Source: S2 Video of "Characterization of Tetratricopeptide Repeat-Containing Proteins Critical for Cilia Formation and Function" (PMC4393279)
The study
The authors look for TTC genes whose expression changes as cultured mouse tracheal cells become multiciliated, then knock down selected genes in zebrafish embryos with antisense morpholinos and examine the embryos and their cilia.

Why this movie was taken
It is one of a set filming cilia in the pronephric duct (embryonic kidney tubule) of living embryos at 60 hours post fertilization, one movie for control and one per knocked-down gene. This embryo was injected with ttc25 morpholino (label "ttc25"). Embryos were treated with PTU to block pigment and with BDM, then embedded in agarose. Single panel, greyscale transmitted-light high-speed video through a 63x oil objective, no fluorescent marker. Anterior is to the left. The red line marks where a kymograph of ciliary movement was taken. Captured at 200 frames per second (5 ms per frame), replayed at 30; the printed clock runs from 0 to 1050 ms. Scale bar 5 µm.

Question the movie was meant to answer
How do the cilia in the pronephric duct move, if at all, in a ttc25 morphant, in pattern, rate and coordination?

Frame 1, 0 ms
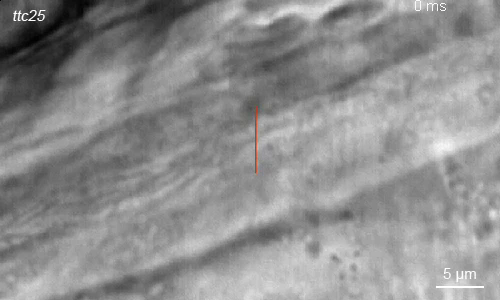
The pronephric duct is the embryo's kidney tubule, a simple epithelium around a fluid-filled lumen. In zebrafish at this age, singly ciliated cells and multiciliated cells share the tubule, and their 9+2 cilia normally beat fast, in coordinated waves, helping drive fluid posteriorly (here to the right) toward the cloaca. Axonemal dyneins power this by sliding neighbouring doublet microtubules. BDM quiets muscle by inhibiting myosin, so any rapid oscillation confined to the lumen can be attributed mainly to cilia.

In other work, Ttc25 helps dock outer dynein arms, the motors that largely set beat frequency and power, onto the doublets. Losing it would be expected to slow or stop beating, without necessarily preventing cilia from forming. The morpholino tests that here.

In this morphant the tubule is present, running obliquely with a sharply contrasted lower border. Fine parallel streaks lie along its long axis, most clearly anterior to the kymograph line, and are probably bundled cilia, suggesting that the axonemes have assembled, although folded cell membranes could look similar in transmitted light. A single instant cannot distinguish cilia at rest from cilia caught mid-stroke. The test is whether these streaks change shape and position over the next tens of milliseconds.

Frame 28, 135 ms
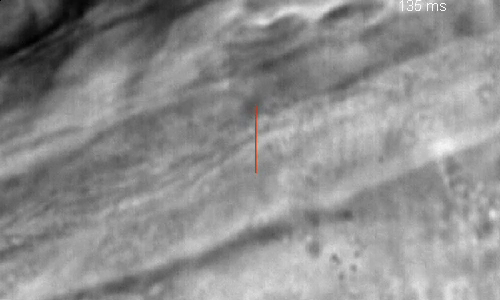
The cilia next to the kymograph line move only slowly, while a second bundle in the same duct beats fast. Just anterior to the line, separate short streaks give way to a longer, gently curved one that reaches the line by 135 ms, with displacements of a few tenths of a micrometre. Followed every 5 ms, these cilia show no regular fast cycle: the streak at the line rises around 80 and 140 ms and barely dips between. About 25 µm anterior, at the edge of the field, cilia oscillate over roughly half a micrometre at about 35 to 37 beats per second, close to the 38 per second of this study's control embryo. The duct walls stay still, so the streaks are cilia rather than folded membranes.

Axonemal dyneins therefore probably still drive a near-normal rhythm in some cilia of this morphant, while others are almost idle. Uneven loss of Ttc25, leaving more docked outer arms in some cilia, could produce that difference, although passive swaying may contribute near the line.

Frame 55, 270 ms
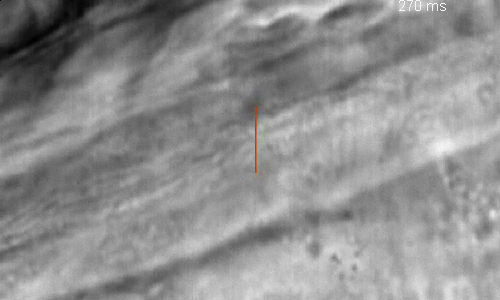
The cilia near the line become quieter rather than building up a stroke. The long, curved streak that reached the kymograph line at 135 ms breaks up by about 165 to 180 ms into shorter segments. A sloping streak forms again just anterior to the line around 225 to 250 ms, and by 270 ms the short-segment arrangement is back, while the duct walls hold still. These changes are slow and gradual between consecutive 5 ms frames, so no fast beat is being missed, and from about 225 ms the cilia at the line itself hardly move. The bundle at the anterior edge of the field keeps beating at about 36 per second throughout.

The return to similar shapes near the line fits weak, irregular bending, but fluid stirred by the beating bundle could also rock slack cilia back and forth. Neighbouring streaks show no clear shared wave here. The contrast between quiet and beating cilia in one tubule suggests that motor activity differs from cell to cell; too few docked outer arms could explain the quiet ones, which remains an inference.

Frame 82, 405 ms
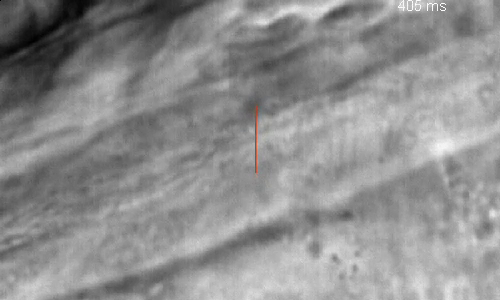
The cilia near the kymograph line stay nearly idle, shifting slowly without a sustained beat. Just anterior to the line, short segments persist to 290 ms, smooth into longer streaks by 315 ms, and join into a wavy, sloping streak by 360 ms before looking broken and wavy again at 405 ms. At the line itself, movement barely exceeds that of the still duct wall. About 17 µm anterior, in contrast, one streak bends at about 310, 350 and 385 ms, near 27 beats per second, and the bundle at the anterior edge of the field continues at about 35 per second.

Cilia in this morphant therefore range from rhythmic to almost motionless along 25 µm of duct. Dynein-driven sliding explains the regular bending anteriorly; the slow changes near the line could be feeble sliding or passive rocking. Alternation between long and broken streaks probably reflects cilia tilting through the thin focal plane, so some movement may be hidden. The nearly still cilia show no clear shared wave with their neighbours.

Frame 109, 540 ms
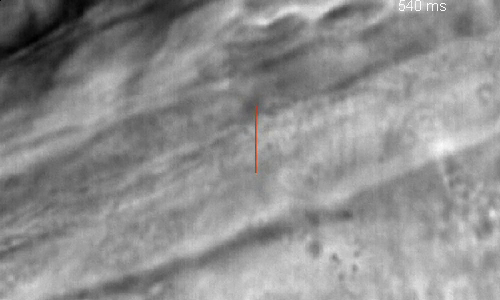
The cilia near the kymograph line begin to stir rhythmically, though still weakly. Just anterior to it, short segments are present from 430 ms, and from about 450 ms their contrast fluctuates with a period near 40 ms. Their arrangement at 470 and 495 ms is nearly the same, and the frames between change only slightly, so no large beat is hidden there. At the line itself little moves until about 510 ms. By 520 ms the segments have joined into a long, wavy streak reaching the line, which is straighter and more parallel to the duct at 540 ms, while the walls hold still. The anterior bundle keeps beating at about 36 per second.

The emerging 40 ms rhythm suggests that dyneins are starting to slide doublets in alternation along these axonemes, which passive rocking by the faster anterior bundle would not produce. The wavy shape at 520 ms, if it is one cilium or an aligned bundle, fits several bends along its length. Why the cilia restart now is not visible; intermittent activity would fit too few docked outer arms, but this is an inference.

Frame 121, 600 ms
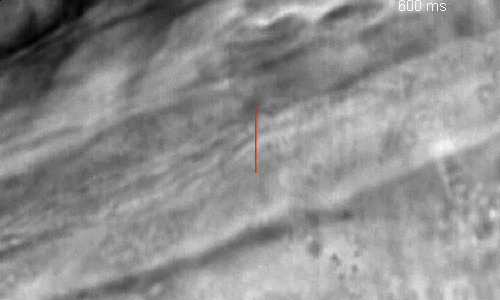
The cilia near the kymograph line enter their first clear bout of beating, the strongest evidence so far that dyneins actively bend them. The bundle is faint and nearly straight at 540 ms. A sloping segment appears just anterior to the line at 550 ms and becomes a curved streak at and beyond it by 560 to 570 ms. The bundle flattens at 580 to 585 ms, then repeats the sequence, with the strong curve back at 600 ms while the walls hold still.

The cycle lasts about 40 ms, roughly 25 beats per second, although this covers only one and a half cycles. Cilia in this study's control embryo beat at about 38 per second, so these are about a third slower, as expected if outer-arm power is reduced. The bend reaches points 4 µm further posterior about 17 ms later, a posterior travel of roughly 240 µm per second, so the axonemes still pass sliding from one stretch to the next. Passive rocking is unlikely. Excursion is below a micrometre, against about 1.2 to 2 µm in the control, although the two focal planes may differ.

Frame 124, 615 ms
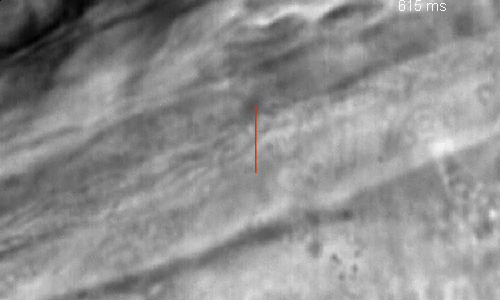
The cilia pass through the relaxing part of the beat seen before, as one bend leaves the kymograph line and another probably forms anterior to it. The curved streak at the line is sharp at 600 ms, still present but softer at 605 ms, weaker at 610 ms and largely gone just anterior to the line by 615 ms. Meanwhile, several micrometres anterior, sloping segments become a set of short, parallel arches by 610 to 615 ms, while the walls hold still.

The fading fits the roughly 40 ms cycle, and the gradual change between consecutive 5 ms frames makes it unlikely that a much faster beat is being missed. Opposite changes at two places suggest a bend passing along the cilia, as dynein-driven sliding would produce, though tilting through the focal plane could contribute. The arches lie side by side and change together, so my earlier remark that neighbours share no obvious wave may understate local coordination.

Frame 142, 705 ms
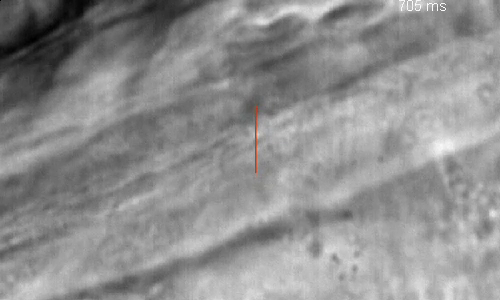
The cilia at the kymograph line stop their bout of beating, while cilia further anterior keep going. Just anterior to the line, the short arches of 615 ms give way by 630 ms to a longer sloping streak that reaches the line. From about 640 ms movement at the line drops to roughly a third of its level during the bout, and the streaks there only drift slowly, though separate short segments appear just anterior to it at 665 to 680 ms. By 705 ms the bundle lies as long, nearly straight streaks, and the duct walls have not moved.

About 13 µm anterior, by contrast, a streak rises at about 635, 668 and 702 ms, near 30 beats per second, and the bundle at the anterior edge continues at about 37. The arrest is therefore local, and neither drift nor a general loss of energy explains it. Dyneins that are too few or poorly coordinated could fail to sustain the cycle, although cilia swinging out of the focal plane would also appear to stop. Neighbouring groups of cilia are not sharing one rhythm.

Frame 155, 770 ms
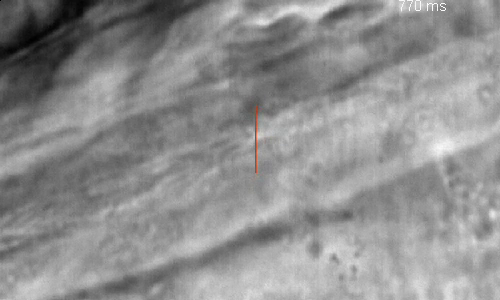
The cilia at the kymograph line remain nearly idle for most of this interval, and the regular beating is further anterior. Just anterior to the line, the nearly straight streaks of 705 ms bow slightly by 715 ms, look segmented by 725 ms, rejoin by 740 to 750 ms and bow again at 760 ms. These changes are small, and the streak at the line hardly shifts until about 760 ms, when it makes one downward swing that is lowest near 770 ms. The duct walls stay still.

About 13 µm anterior, a streak rises at about 702 and 743 ms, continuing a roughly 40 ms cycle, or 25 beats per second, and the bundle at the anterior edge holds about 38. Dyneins there therefore keep cycling, whereas near the line the small shape changes do not form a steady rhythm. The late swing may mark renewed sliding, or a cilium returning to focus. Quiet and beating cilia side by side suggest that the knockdown leaves each cilium with different motor capacity, or that coupling between them is weak.

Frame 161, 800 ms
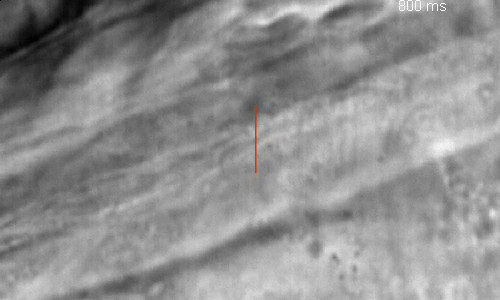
The cilia at the kymograph line make one upward swing out of their quiet period, rather than another beat in a steady series. Just anterior to the line, the short segments of 770 ms change little until 780 ms. They then join into longer streaks by 785 to 790 ms, and by 795 to 800 ms a sloping, curved streak crosses the line, while the duct walls hold still. At and just beyond the line, cilia that were lowest near 770 ms have risen by about 800 ms. The swing follows a stretch of about 120 ms with little movement there, so it restarts activity rather than extending a regular rhythm.

Several micrometres anterior, a streak sharpens around 785 to 790 ms, about 40 ms after its previous rise, so those cilia keep near 25 beats per second. The restart at the line could be dyneins there beginning to cycle, perhaps helped by the beating neighbours through the fluid between them. Separate cilia tilting into focus could look similar.

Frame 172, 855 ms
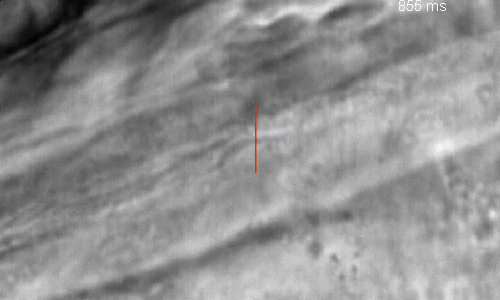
The cilia at the kymograph line break into strong beating, the start of the most vigorous bout so far. Just anterior to the line, a hooked curve is clear at 810 ms, fades by 820 ms, and gives way to a short, steeper segment at the line by 830 to 835 ms. At and just beyond the line the streak stays raised until about 825 ms and then swings down by 845 ms. A similar hook returns at 855 ms, about 45 ms after the first, while the walls hold still. Movement at the line is now about four times that of 700 to 750 ms.

Several micrometres anterior, the streak that sharpened near 785 to 790 ms sharpens again around 825 to 835 ms, about 40 ms later. The two sites alternate by roughly half a cycle, and both now beat at about 22 to 25 per second, still below the control's 38. Dyneins can therefore drive full cycles here, so the earlier quiet was not permanent immotility. Neighbours falling into similar timing as the bout starts suggests coupling through the fluid, though this is a guess.

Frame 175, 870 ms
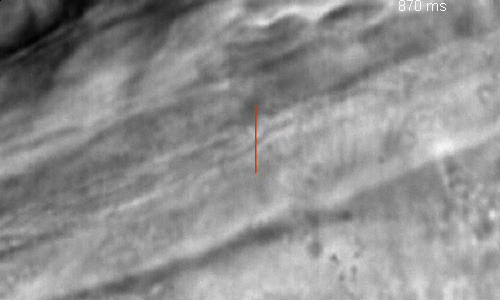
The cilia straighten out of the bend that peaked at 855 ms, entering the next phase of the beat. The hooked curve just anterior to the kymograph line softens at 860 ms. By 865 to 870 ms it has become a straighter, sloping streak that runs through the line and continues as paired streaks just beyond it, while the duct walls hold still. The earlier hook, clear at 810 ms, also faded within about 10 ms, so the timing fits the roughly 45 ms rhythm and continued dynein-driven sliding.

The hook fades anterior to the line as a sloping contour appears posterior to it, which would fit a bend moving posteriorly along the cilia. Tilting through the focal plane could produce the same sequence, so direction is still open. Several micrometres anterior, the streak is already sharp again at 860 ms, sooner than a strict 45 ms repeat predicts, so the half-cycle alternation I described between the two sites is probably only approximate.

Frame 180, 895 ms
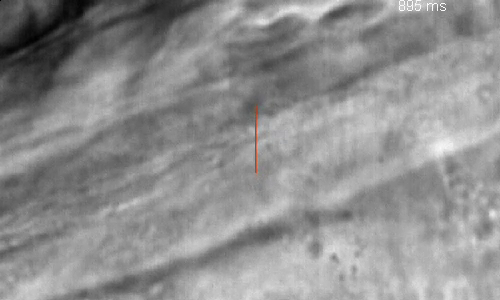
The cilia bend again after straightening, and this beat comes round sooner than the last. The sloping streak through the kymograph line at 870 ms gives way to short, steeper segments just anterior to it by 880 ms. These sharpen into a hooked curve by 890 ms, which is breaking up at 895 ms, while the paired streaks beyond the line fade and the walls hold still. The hook was clear at 855 ms, so it returns after about 35 ms, against 45 ms for the previous beat. A range of roughly 22 to 28 beats per second describes the rhythm better than a fixed 45 ms cycle.

Continued dynein-driven sliding explains this best; the variable interval could reflect uneven motor activity, or different overlapping cilia coming into focus. The foot of the hook stays nearly in place, but the opposite phase of the bend passes along the streak, reaching its low point at about 865 ms just anterior to the line and 885 to 890 ms beyond it. That delay, about 6 µm in 25 ms, supports bends travelling posteriorly. Several micrometres anterior, the streak dims and sharpens again by 895 ms, so that site is also still active.

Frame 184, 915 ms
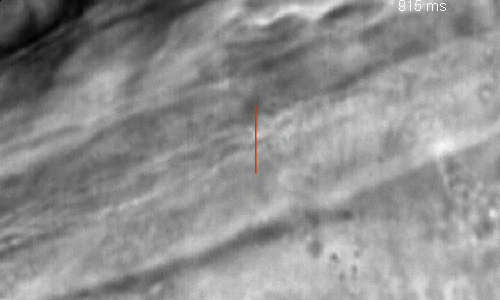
The cilia leave the 890 ms bend, straighten, and begin to bend again, so the beat continues without a pause. The broken hook just anterior to the kymograph line fades by 900 to 905 ms as paired streaks brighten just posterior to it. Longer, straighter streaks then reach the line at 910 ms, and by 915 ms they bow into two or three nearly parallel arches while the walls hold still. The paired streaks were also present at 865 to 870 ms, so they return after about 35 ms, near the fast end of the 22 to 28 beats per second range.

The hook fades anteriorly before streaks strengthen posteriorly, as after 855 ms. This repeat keeps posterior travel of the bend plausible, although the hook itself did not visibly move, and tilting through focus could look the same. The arches bow together, which suggests that neighbouring cilia, driven by their remaining dyneins, are locally in step. Several micrometres anterior, the streak stays sharp until 910 ms and softens as the arches form, again roughly out of phase.

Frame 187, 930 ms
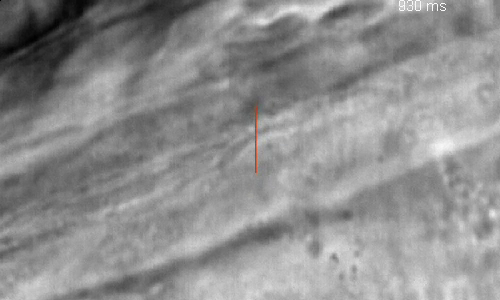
The cilia carry the new bend through to its peak and release it, and here the bend itself seems to travel posteriorly. The shallow arches just anterior to the kymograph line at 915 ms deepen at 920 ms, with the lowest one gaining a steep anterior flank. It forms a hook by 925 ms, and by 930 ms its rounded crest has passed the line and continues as paired streaks, while the duct walls hold still. The crest advances across consecutive 5 ms frames while the foot of the hook stays nearly in place, which fits a bend propagating along anchored axonemes by sequential dynein sliding better than the fading seen earlier did. Tilt through focus could still contribute.

Hooks at about 855, 890 and 925 ms give two successive 35 ms beats, near 28 per second, so the rhythm looks steadier here. Motors therefore still drive regular beating despite the knockdown. Several micrometres anterior, the streak dims at 920 ms and sharpens again by 930 ms, so that site remains active too.

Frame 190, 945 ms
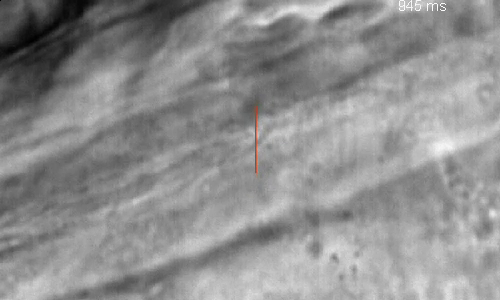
The cilia finish releasing the 925 ms bend and start setting up the next one further anterior, so the beat runs on without a pause. The hook just anterior to the kymograph line has largely faded by 935 ms, leaving a short remnant. The paired streaks beyond the line outlast it, then soften and shorten by 940 to 945 ms. Meanwhile the streak several micrometres anterior is sharpest around 935 to 940 ms, and beside it a second, gently arched streak lengthens through 945 ms, while the duct walls stay still.

Longer streaks also followed the previous hook at about 910 ms, so their return at 945 ms supports a 35 ms beat, near 28 per second. The hook fades before the posterior streaks do, which fits a bend leaving posteriorly as dyneins probably start another behind it. The new arch has not visibly advanced, however, so this interval adds only indirect support for posterior travel, and tilting through focus could mimic it.

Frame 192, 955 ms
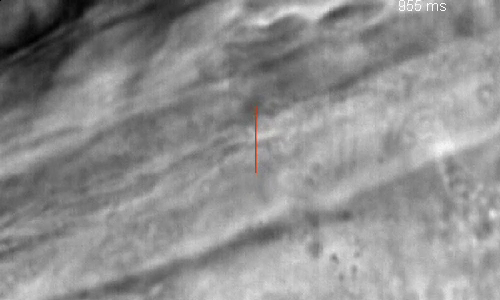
The cilia build the next bend on schedule, re-entering the phase that preceded the last hook. Just anterior to the kymograph line, the faint, fairly straight streaks of 945 ms gain contrast and bow gently by 950 ms. By 955 ms they form two nearly parallel, shallow arches, and the lower one runs through the line into a bright streak just beyond it, while the duct walls hold still. Similar arches were present at 915 ms, so this phase returns after about 40 ms, or 25 beats per second, within the 22 to 28 range; the strict 35 ms beat I favoured was probably too exact.

Several micrometres anterior, the sharp streak of 945 ms fades as the arches strengthen, as it did before the last hook. This repeated order supports dynein-driven bending that is locally coordinated, with the arched cilia moving together. A bend passing posteriorly would fit, but no single crest can be followed between the two sites, so tilting through focus remains possible.

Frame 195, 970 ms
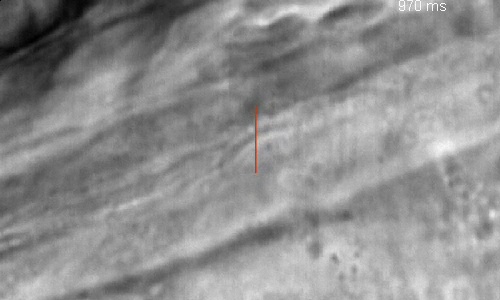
The cilia carry the new bend through to its peak and begin releasing it, in the same order and at the same pace as the previous beat. Just anterior to the kymograph line, the lower arch deepens at 960 ms and forms a hook with a steep anterior flank by 965 ms. By 970 ms its crest has shifted past the line into paired streaks, while its foot and the duct walls stay nearly in place. The last hook peaked at 925 ms, so this beat takes about 40 ms, or 25 per second.

A crest moving over a nearly fixed foot is again what dynein sliding passed along an anchored axoneme would produce, and its recurrence makes posterior travel more convincing, although tilt through focus could still contribute. Several micrometres anterior, the streak sharpens again by 970 ms, as it did at 930 ms, so the two sites probably stay in a stable phase relationship. Whether stroke size is reduced still needs the control.

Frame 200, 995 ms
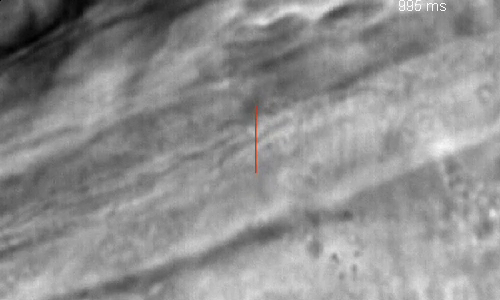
The cilia keep their rhythm but begin to lose strength, as the bout of vigorous beating starts to fade. The hook just anterior to the kymograph line softens at 975 ms and has largely faded by 980 ms. Fairly straight streaks gain contrast there from 985 to 990 ms, and by 995 ms they bow into nearly parallel, shallow arches, the lower one continuing through the line, while the duct walls hold still. Similar arches appeared at about 915 and 955 ms, so two successive cycles last about 40 ms, or 25 beats per second. The change from frame to frame at the line, however, is about half what it was in the previous beat.

A weaker stroke at unchanged timing suggests that dyneins still switch in sequence but move the axonemes less, or that the cilia are tilting out of focus. The bend still travels posteriorly: its low point passes at about 975 ms just anterior to the line and about 995 ms beyond it. Several micrometres anterior, the bright streak of 970 to 975 ms weakens as the arches form.

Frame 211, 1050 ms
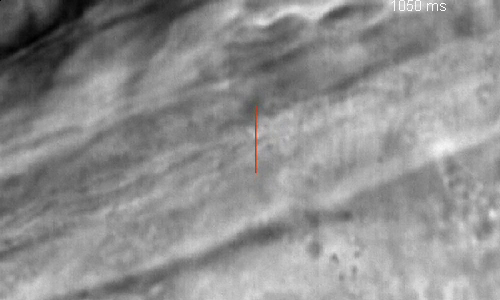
The cilia go on cycling just anterior to the kymograph line, but at the line the bout dies down. Just anterior to it, the arches of 995 ms steepen into a hook by 1005 ms, fade by 1015 to 1020 ms, return as arches by 1030 ms and form a hook again by 1040 ms, which has largely faded by 1050 ms. Hooks at about 855, 890, 925, 965, 1005 and 1040 ms give five beats in roughly 185 ms, about 27 per second. At and just beyond the line, the streak rises near 1010 ms, sinks by about 1035 ms and then stays down. Movement there is about half that of 950 to 1000 ms, and the duct walls hold still.

Dynein-driven beating therefore occurs, but in bouts that swell and fade. Even at its best it is slower than the control's steady 38 per second, and excursions of about 0.5 to 1 µm fall below the control's 1.2 to 2 µm, although focal planes differ. Incomplete knockdown or inner-arm activity could sustain what remains. Neighbouring cilia look locally in step; fluid flow is not measured here.

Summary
The pronephric duct is a ciliated kidney tubule. Dyneins slide doublet microtubules inside each axoneme, bending the cilium, and repeated bends normally help push fluid toward the cloaca. In this ttc25 morphant, cilia had assembled, lying as bundles along the lumen from 0 ms, but they did not beat alike. About 25 µm anterior to the kymograph line, a bundle oscillated throughout at about 35 to 38 per second over roughly half a micrometre. Near the line, cilia moved slowly and weakly until about 450 to 510 ms, beat in a bout at about 25 per second until about 630 ms, and then fell nearly idle until about 760 ms. After a single swing they beat vigorously from about 825 ms, with hooks at about 855, 890, 925, 965, 1005 and 1040 ms (about 27 per second), weakening after 975 ms. Cilia 13 µm anterior kept roughly 25 to 30 per second through the quiet spell. During bouts, bends travelled posteriorly at about 240 µm per second. The duct walls stayed still and in focus.

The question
Largely answered for this embryo. The cilia move, but near the line in bouts separated by near-stillness, at roughly 22 to 28 beats per second and with excursions of about 0.5 to 1 µm. Cilia in the control movie beat without pause at 38 per second, with 1.2 to 2 µm excursions and posteriorly travelling bends. So direction of travel and local coordination survive during bouts, while steadiness, rate and probably stroke size are reduced, and neighbouring groups of cilia do not share one rhythm. The bouts at 540 to 620 and 825 to 1000 ms, against the quiet at 640 to 760 ms, show this best. Focal planes differ between movies, cilia may swing out of focus, and knockdown is not confirmed here. One embryo of each kind cannot define Ttc25's role; the ttc36 morphant movie also shows a rate near 26 per second, although a steady one.

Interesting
1. Cilia near the line start and stop, while the anterior bundle does not. Human TTC25 mutations remove most or all outer arms from respiratory cilia (PMC10139691), so cilia with few arms might fail to sustain a cycle. I am confident in the bouts, less so in the cause. Stain outer-arm dynein in morphants and null mutants and match it to beating, cilium by cilium.

2. One bundle keeps a control-like rate with a small visible excursion. Its cells may retain more Ttc25, or its cilia may lie obliquely to the focal plane. Confidence is moderate in the rate, low in the reason. Compare many positions along ducts in control and morphant embryos, with sparsely labelled cilia.

3. Near the line, the bout from about 825 ms begins while cilia 13 µm anterior are already beating, perhaps because moving fluid entrains them. Confidence is low. Fast volumetric imaging with tracer beads would show whether flow precedes each bout, and whether intermittent beating still moves fluid.

